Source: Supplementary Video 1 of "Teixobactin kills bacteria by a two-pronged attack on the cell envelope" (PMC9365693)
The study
Teixobactin is an antibiotic active against Gram-positive bacteria. It targets lipid II, a membrane-bound precursor of the cell wall. The authors use solid-state NMR, microscopy, bacterial assays and simulations to study how the drug interacts with lipid II and with membranes.

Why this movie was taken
To watch the membrane surface in real time by high-speed atomic force microscopy in liquid. There are no cells and no fluorescent markers. The sample is an artificial bilayer of the phospholipid DOPC with 1% (mol) lipid II, lying on mica. Teixobactin (800 nM) is added to the liquid; the legend of the figure made from this movie says after 24 s. Single panel, seen from above. Colour shows height: dark brown or black is lower, orange to yellow is higher. Images are built line by line. One frame every 2 s (0.5 frames per second); the printed clock runs from 0 to 626 s. Scale bar 100 nm. The paper does not identify the small bright spots present at the start.

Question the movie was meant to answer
Does the surface of a lipid II-containing membrane change after teixobactin is added, and if so how, when and where?

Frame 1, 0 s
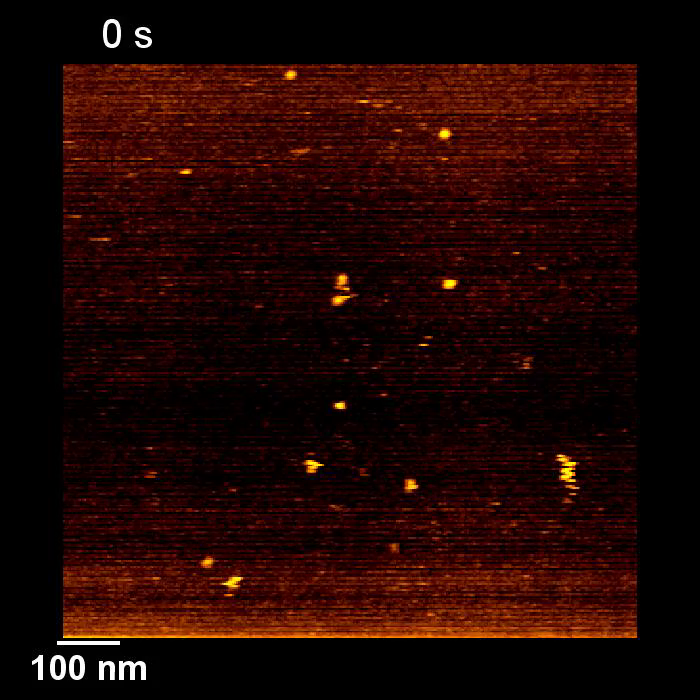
The system is a stripped-down bacterial membrane: a fluid DOPC bilayer resting on mica, with about one lipid in a hundred being lipid II. In Gram-positive bacteria, lipid II carries a disaccharide-pentapeptide building block on a pyrophosphate and a long undecaprenyl tail. Once it reaches the outer face of the membrane, enzymes join its sugars into peptidoglycan. Here there are no enzymes, wall or metabolism, so any change after teixobactin arrives should come from drug, lipid II and phospholipid alone. The experiment asks whether binding reshapes the membrane surface.

Drug is not due until about 24 s, so this is the resting state. The bilayer is essentially flat and continuous, with no holes, raised domains or ordered structures. The broad height gradient toward the top and bottom edges is probably scanner background. At 1%, this roughly 900 nm field should hold around ten thousand lipid II molecules per leaflet, yet none stand out, as expected if they are dispersed and diffusing faster than the probe can trace them.

About a dozen small protrusions break the surface. Some are compact, while others are jagged from one scan line to the next, suggesting they shift during imaging and are loosely held. Their identity is unknown; they could be adsorbed vesicles, debris or lipid aggregates, and they predate the drug.

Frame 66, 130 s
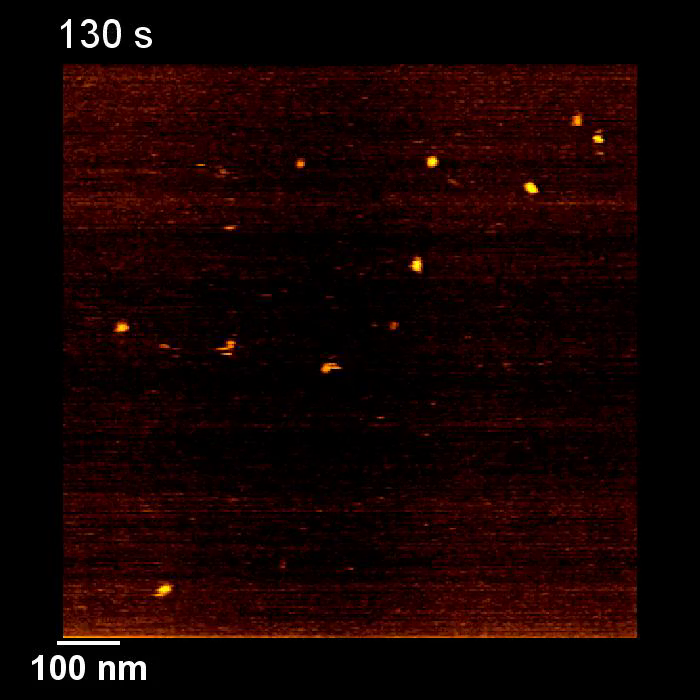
The membrane has now probably met teixobactin, yet its surface still looks like the resting bilayer: flat and continuous, with no holes, raised patches or ordered assemblies. Imaging was interrupted while the drug went in, so roughly 100 s of possible exposure went unseen and the moment the drug reached the bilayer is unknown.

The flat surface does not mean nothing has bound. Teixobactin is known to bind the pyrophosphate and first sugar of lipid II, and single complexes or small clusters diffusing in fluid DOPC would probably be too low and too fast to trace. If larger assemblies form, they may first need a slow nucleation step. Slow mixing of the drug is an equally good explanation.

The small protrusions are about as numerous as before but in new places. Several had already shifted by 22 s, before the drug, which supports loose attachment. Their rearrangement is therefore not evidence of drug action, and the imaged area may also have shifted during addition.

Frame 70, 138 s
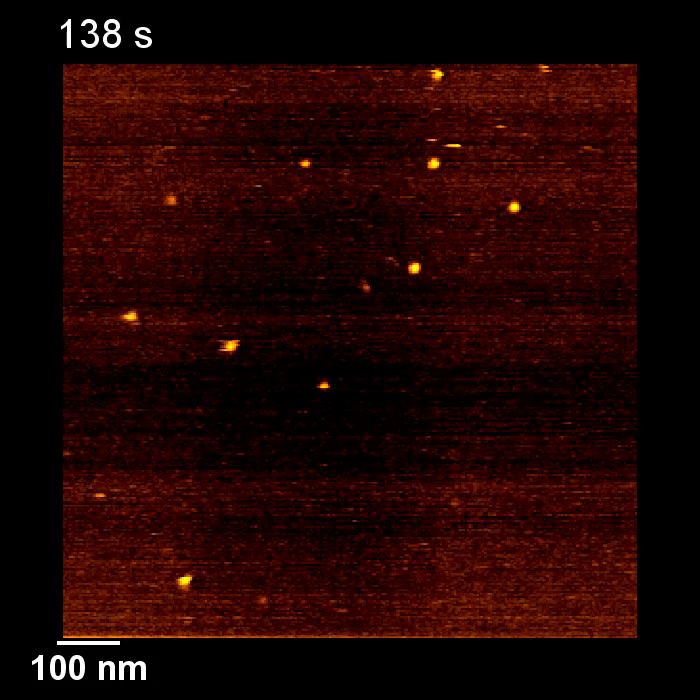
The bilayer has still not visibly responded to teixobactin. It stays flat and continuous, and the slight brightening comes in bands along the scan lines, so it is not evidence of a raised domain. If drug and lipid II are pairing now, their complexes remain too small or too mobile to trace. This short interval cannot separate slow nucleation from slow drug arrival.

The protrusions do reveal how they are held. Several in the upper and central membrane barely moved, while the one near the lower edge wandered roughly 100 nm and then turned back. Such independent, reversing motion cannot be drift of the whole image and resembles a random walk, although tip pushing may contribute. Steps of about 30 to 70 nm per 2 s would be thousands of times slower than known DOPC lipid diffusion, so that protrusion is probably a larger particle or aggregate dragging on the membrane or mica, with its stationary neighbours pinned more firmly. None has grown or seeded an ordered structure.

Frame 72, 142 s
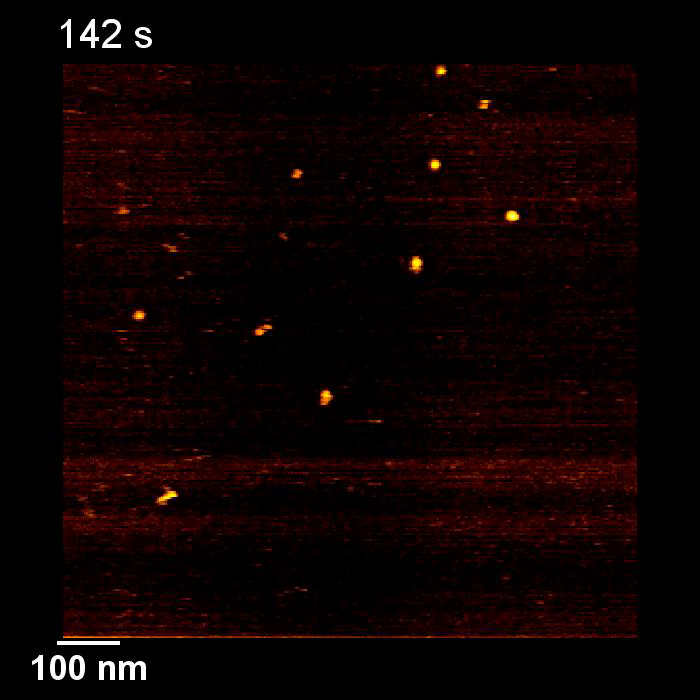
Teixobactin has still not visibly reorganised the bilayer. It remains flat, with no holes, raised domains or ordered assemblies, and the brief whole-field brightening at 140 s, gone by 142 s, is a disturbance of the height signal rather than membrane swelling.

The protrusions show that attachment can loosen. The one near the lower edge travelled roughly 60 nm and then 90 nm, heading toward the membrane's centre. A particle left of centre stayed put until 140 s, then shifted about 60 nm and now looks two-lobed, as expected if it moved between scan lines, though it could be splitting. Pinning is therefore at least partly reversible, while several neighbours to the upper right hardly moved.

Several faint, broken marks now lie in the upper left. They could be small mobile drug–lipid II clusters, but loosely held debris would look the same, and similar faint specks appeared earlier. Unless they persist and grow, they are not evidence of nucleation.

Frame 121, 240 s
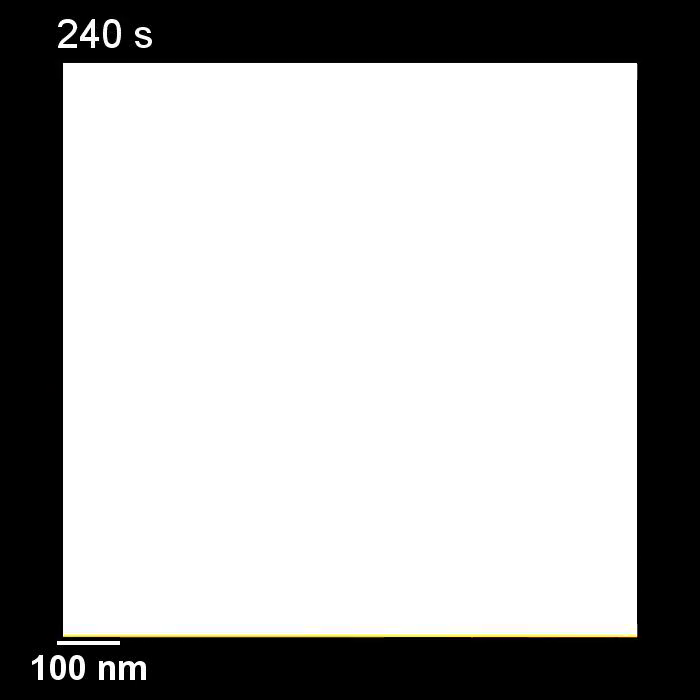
Wherever the surface can be traced, through 218 s, the bilayer still shows no sustained response to teixobactin. It stays flat and continuous between about a dozen protrusions, and none of these has become the seed of a growing patch or fibre. The faint marks seen at 142 s neither persisted in place nor grew, which weakens the idea that they were early drug–lipid II nuclei. Drug and lipid II may still be pairing as complexes too small or mobile to trace, but this movie cannot show that yet.

The protrusions remain unequally held: from 144 to 204 s one near the membrane's centre shifted only about 15 nm, another above it crept about 55 nm, and one near the left edge probably travelled more than 100 nm. Loosely anchored particles being dragged or diffusing would behave this way.

The membrane went untraced for about 40 s in all: the height signal lay below the display range from about 160 to 180 s and from 220 to 238 s, then saturated everywhere at 240 s. The flat surface on returning at 182 s shows that the first gap hid no lasting change. The saturation most likely means the probe lost or was withdrawn from normal contact rather than membrane swelling, and the bilayer's state at 240 s is unknown.

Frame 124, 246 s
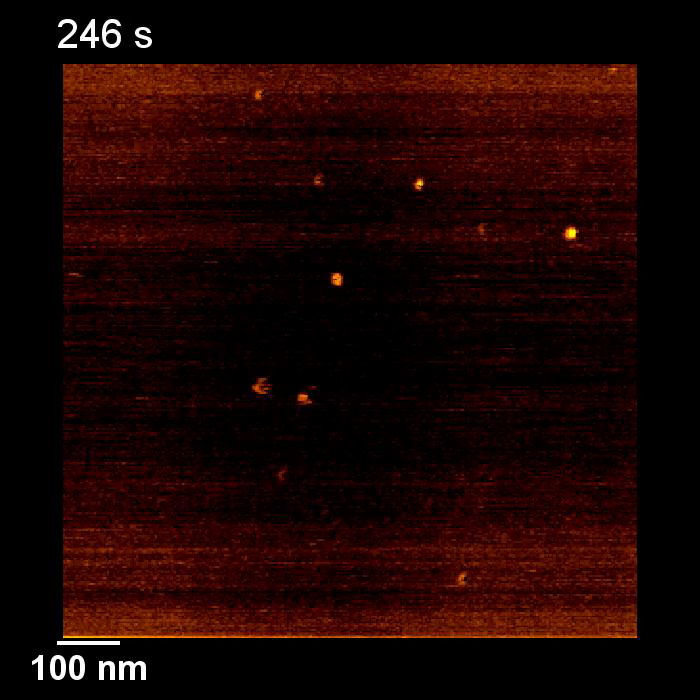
The bilayer itself has not changed. When height tracking returns by 242 s it is still flat and continuous, with no holes, raised patches or fibres, which confirms that the saturated signal at 240 s was a loss of probe tracking rather than a membrane response. More than 200 s after teixobactin was due, any drug–lipid II complexes are still too small or too mobile to trace, or too few have formed to nucleate something larger.

The protrusions now fall into two groups. Six or seven hold their places to within roughly 15 nm, so they are probably pinned. Others roam: one near the upper right edge moved about 70 nm per frame toward the corner, and a faint one below the central pair appeared at 244 s and probably shifted about 90 nm by 246 s. That speck could be a small mobile cluster or a fragment shed by a neighbour, but loose debris is just as likely, and it has not grown.

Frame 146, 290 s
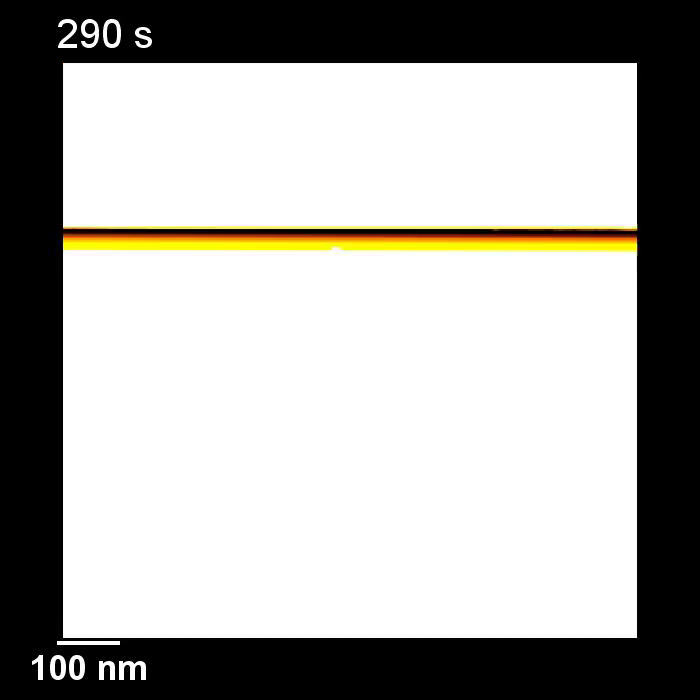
The membrane has probably begun its first visible response to teixobactin. At 276 s there is at most a hint, but by 278 s faint raised streaks cross the previously flat bilayer: the clearest lies right of centre, with fainter ones below. They run obliquely and in more than one direction, so scan-line noise cannot easily explain them. They also last: in most frames to 288 s they can be recognised in much the same places, and the clearest lengthens from roughly 200 nm at 282 s to nearly 300 nm while its contrast rises. A trail left by a dragged particle would not be expected to persist and lengthen, so drug–lipid II complexes are more likely joining end to end into fibrils. The long wait could reflect slow nucleation or slow drug delivery, and noisy imaging from about 268 to 276 s could have hidden a slightly earlier start.

The clearest streak starts beside a small depression, already there by about 266 s, rather than at a pinned protrusion. That could be a local membrane defect, but dark margins around protrusions at 258–260 s show that probe response can mimic pits.

At 290 s the height signal is saturated across nearly the whole field, probably from lost tracking, so the streaks cannot be followed in that frame.

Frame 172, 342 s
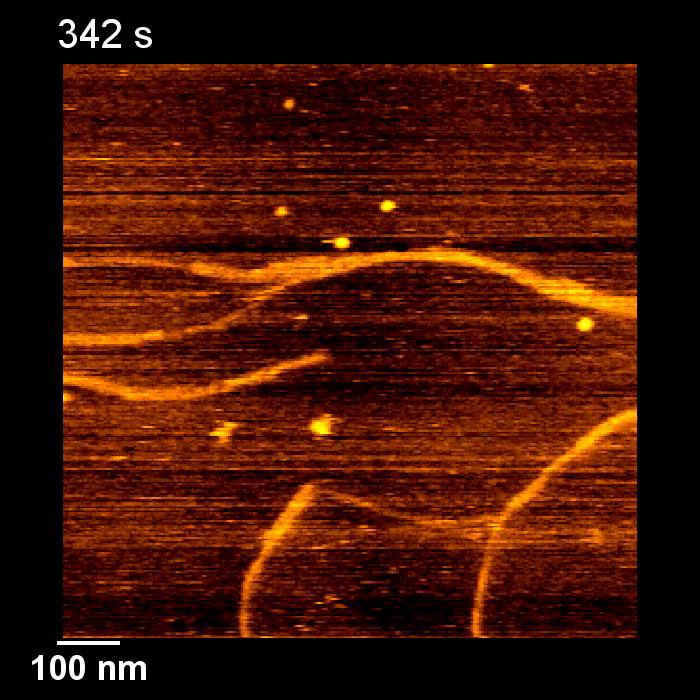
Teixobactin and lipid II are probably now assembling into fibrils across the membrane. The streak first seen at 278 s persisted and thickened, and more fibrils appeared in separate places within tens of seconds, including a short one on open membrane by 320 s, as expected when growth is quick once slow nucleation succeeds. One entering from the lower edge advanced about 190 nm between 316 and 342 s, roughly 7 nm/s, probably as complexes diffusing in the bilayer joined its tip.

Fibrils also meet and associate. A second strand from the lower edge reaches the side of the curved lower right fibril by 322 s, making a fork, and the advancing tip meets that fibril's thin far end, now a linking strand, by 332 s. By 330 s a strand from the left has joined the main fibril across the small depression and the short fibril lies against it; by 342 s another strand from the left edge merges into this thicker band. The linker changes its curve, so it is flexible and still mobile. One free tip moved back about 80 nm after 334 s, by sliding, bending or losing material. Antiparallel β-strand pairing, known for a teixobactin analogue bound to lipid II (PMC7275090), could hold complexes together, but height alone cannot show their composition. The bilayer between them shows no widespread holes.

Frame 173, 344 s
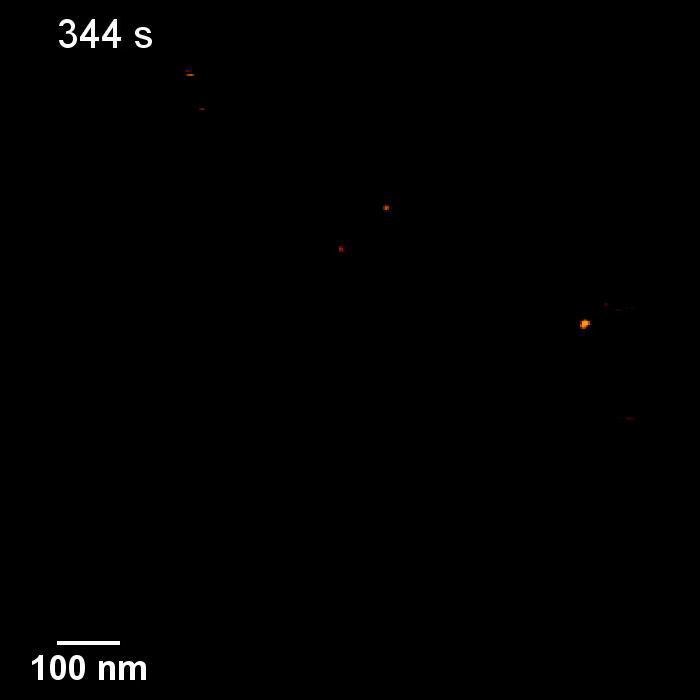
The assembly has probably not changed; this frame shows a sudden downward shift of the whole height signal, which hides the bilayer and most of the fibrils. A drop this large across the entire field within 2 s is best explained by a change in probe contact or height offset, not by fibrils dissolving or the membrane collapsing.

The few points still above the cutoff support this. Three protrusions stay where they were at 342 s, two above the main fibril and one just below its right-hand end, so these particles remain pinned and stand taller than most of the fibrils. Faint traces at the right edge match the thick main band and the lower right fibril, so at least those parts are probably still in place.

Two small marks near the upper left edge have no clear counterpart at 342 s and are probably roaming particles. Growth or further bundling cannot be judged here.

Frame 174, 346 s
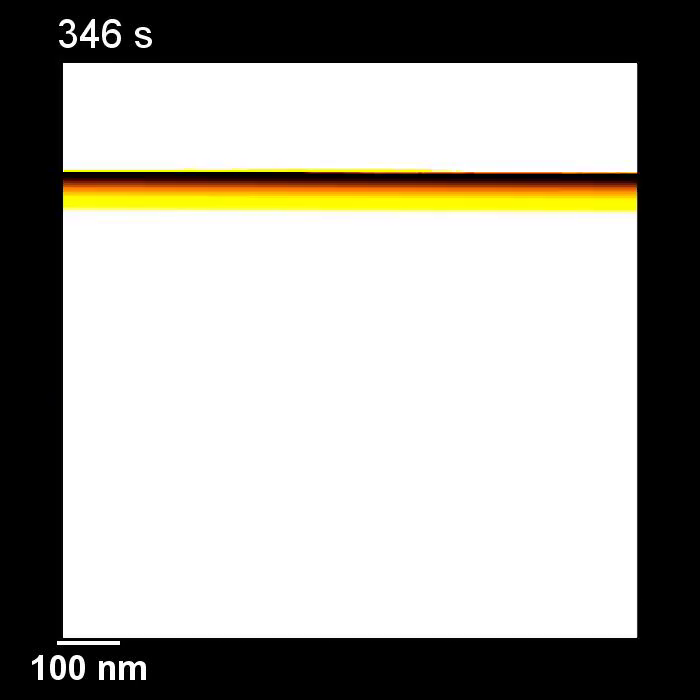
The state of the drug–lipid II assembly is unknown at this moment, because neither the bilayer, the fibrils nor even the pinned protrusions can be traced. The height signal swings from too low at 344 s to saturated at 346 s, broken only by one band spanning the full width along the scan lines. Fibrils running obliquely, or a membrane swelling or tearing, would not produce such a uniform band, so the probe most likely lost or was adjusting its contact. This supports reading the drop at 344 s as a height offset rather than fibril loss.

The fibrils are probably still there: the bilayer came back unchanged after the similar loss at 240 s, and the first streak outlasted the one at 290 s. At the earlier tip speed of about 7 nm/s, a fibril would lengthen by only some 15 nm per frame, so a brief gap should hide little growth. The pinned protrusions can show later whether the same membrane area is being imaged.

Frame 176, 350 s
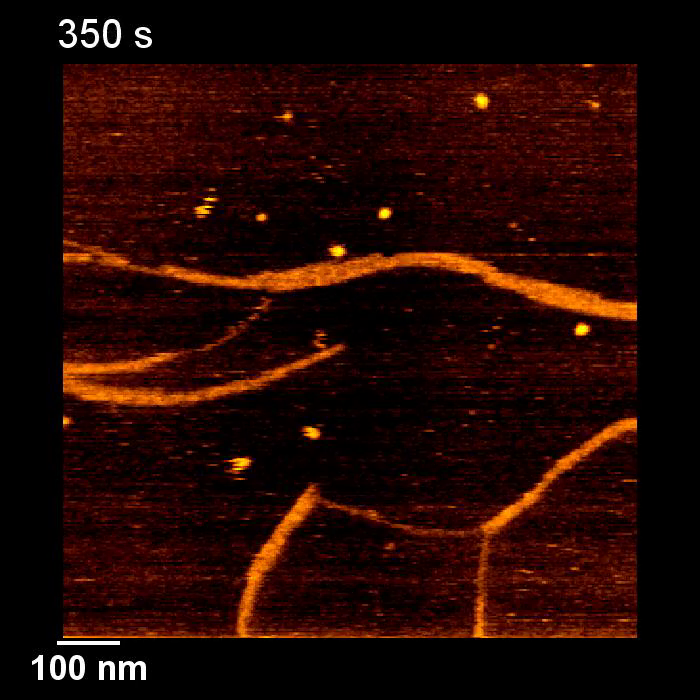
The teixobactin–lipid II fibrils, as they probably are, survived the tracking loss. The same network is back by 348 s, and pinned protrusions hold their places, so this is the same membrane area. That settles the drop at 344 s as a height offset rather than fibril loss.

The assembly is already rearranging. Near the left edge, the strand that merges into the main band from below swings toward the fibril beneath it: their separation falls from about 80 nm at 348 s to 50 nm at 350 s, after about 90 nm at 342 s. Near its junction with the main band this strand narrows to a thin, broken line, so that contact is probably held by only one or two filaments or is coming apart. The free tip of the fibril below did not move measurably from 348 to 350 s.

The layout points to side-by-side bundling. The thick lower right fibril divides into two thinner strands, one running to the lower edge and the other linking to the lower left fibril; the main band likewise frays toward the left edge. Thick fibrils are therefore probably several strands zipped together, perhaps by teixobactin's β-strand pairing. The darker central membrane may reflect image levelling, so thinning cannot be inferred.

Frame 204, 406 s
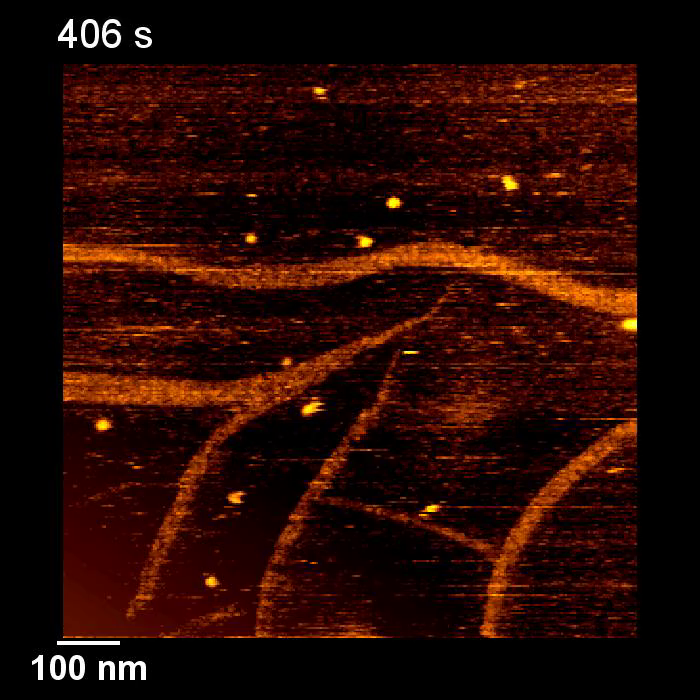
The presumed teixobactin–lipid II fibrils are still growing, nucleating and zipping together. By 352 s the thin strand that joined the main band has let go of it, and by 356 s its left-hand part lies against the fibril below, forming one broad band, so contacts between strands can be exchanged. A short fibril also appears on open membrane by 356 s, evidence of fresh nucleation. It extends mainly downward, fastest between 368 and 378 s (about 15 nm/s at that end), and its upper end joins the left band by about 382 s.

The lower central tip advances about 240 nm in 56 s, growing past the linking strand, which becomes a side branch. The upper strand also lengthens, and its tip comes up against the underside of the main band by 402–404 s. Both tips taper, so a few filaments probably lead while others add behind. The forked right-hand fibril becomes one thicker curve; the linker shifts along it, fades short of it at 378 s and meets its side again by 382 s. By 402–404 s further thin strands enter from the lower and left edges. The weaker contrast by 406 s, which makes thin tips look shorter, seems to be reduced image quality rather than disassembly.

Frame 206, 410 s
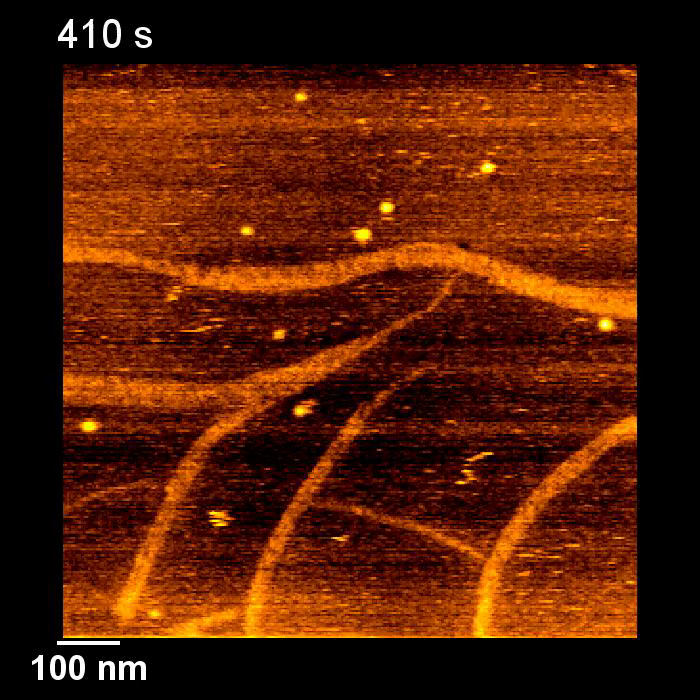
The presumed teixobactin–lipid II fibrils keep their layout over these 4 s, and their thin leading ends behave as flexible filaments. The upper strand's tip, which looked 20–30 nm short of the main band in the dim frame at 406 s, is seen at 410 s touching or nearly touching the band's underside. It already reached this point at 402–404 s, so the contact is not new; a growing or swinging end has probably been captured by the thicker bundle. The lower central tip bends away instead, swinging roughly 60 nm to the right while the thick stem behind it holds its course. It lengthened little, so this is mostly reorientation, probably because a few filaments bend more easily than a bundle.

Two strands that were faint at 406 s are clear again: one runs from the left edge to the left branch, another from the lower edge almost to the central fibril. Sharper imaging explains part of this, so their growth cannot be measured.

Tracking was lost at 408 s, but the network's return with better contrast supports poor image quality, not disassembly, at 406 s. Some protrusions near the right edge moved about 40 nm while the main band stayed put, so they are not firmly attached to it.

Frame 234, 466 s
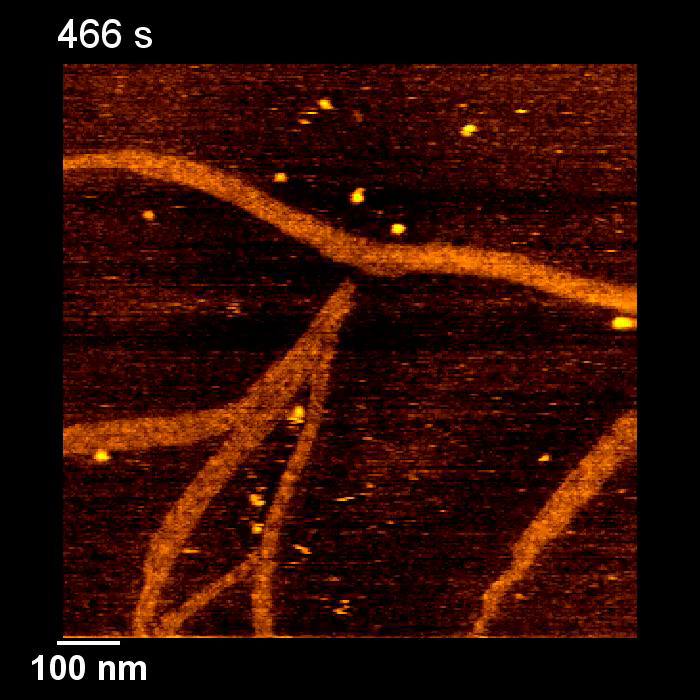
The presumed teixobactin–lipid II fibrils are now mainly rearranging rather than lengthening, with side-to-side contacts forming and breaking. The central fibril's flexible tip swings upward and meets the upper strand by 416 s; by 428 s they share a stem over 100 nm long, probably zipped laterally. As they zip, the stem's end shifts nearly 200 nm leftward along the main band. The linker slides up the right-hand fibril, releases the central one between 424 and 426 s and is gone by 434 s. It may have folded onto the right-hand fibril, which grows broader, though loss is possible. The lower strand bridges to the central fibril by 414 s.

Even thick bundles are mobile: at the left edge, the main band and left branch bow apart by roughly 150 and 80 nm while the main band's right end hardly moves. A tall, broad mound appears between them by 424 s, drifts toward the left edge after 442 s and is gone by 460 s. Most of the bowing happens while it is present, so a membrane bulge or vesicle pushing the bundles apart is possible, though not shown. A second, weaker mound comes and goes beside the central fibril from 414 s. The stem touches the main band intermittently, then stays just short of it from about 460 s, suggesting weak contact. Protrusions earlier called pinned also shift, so their anchoring is temporary.

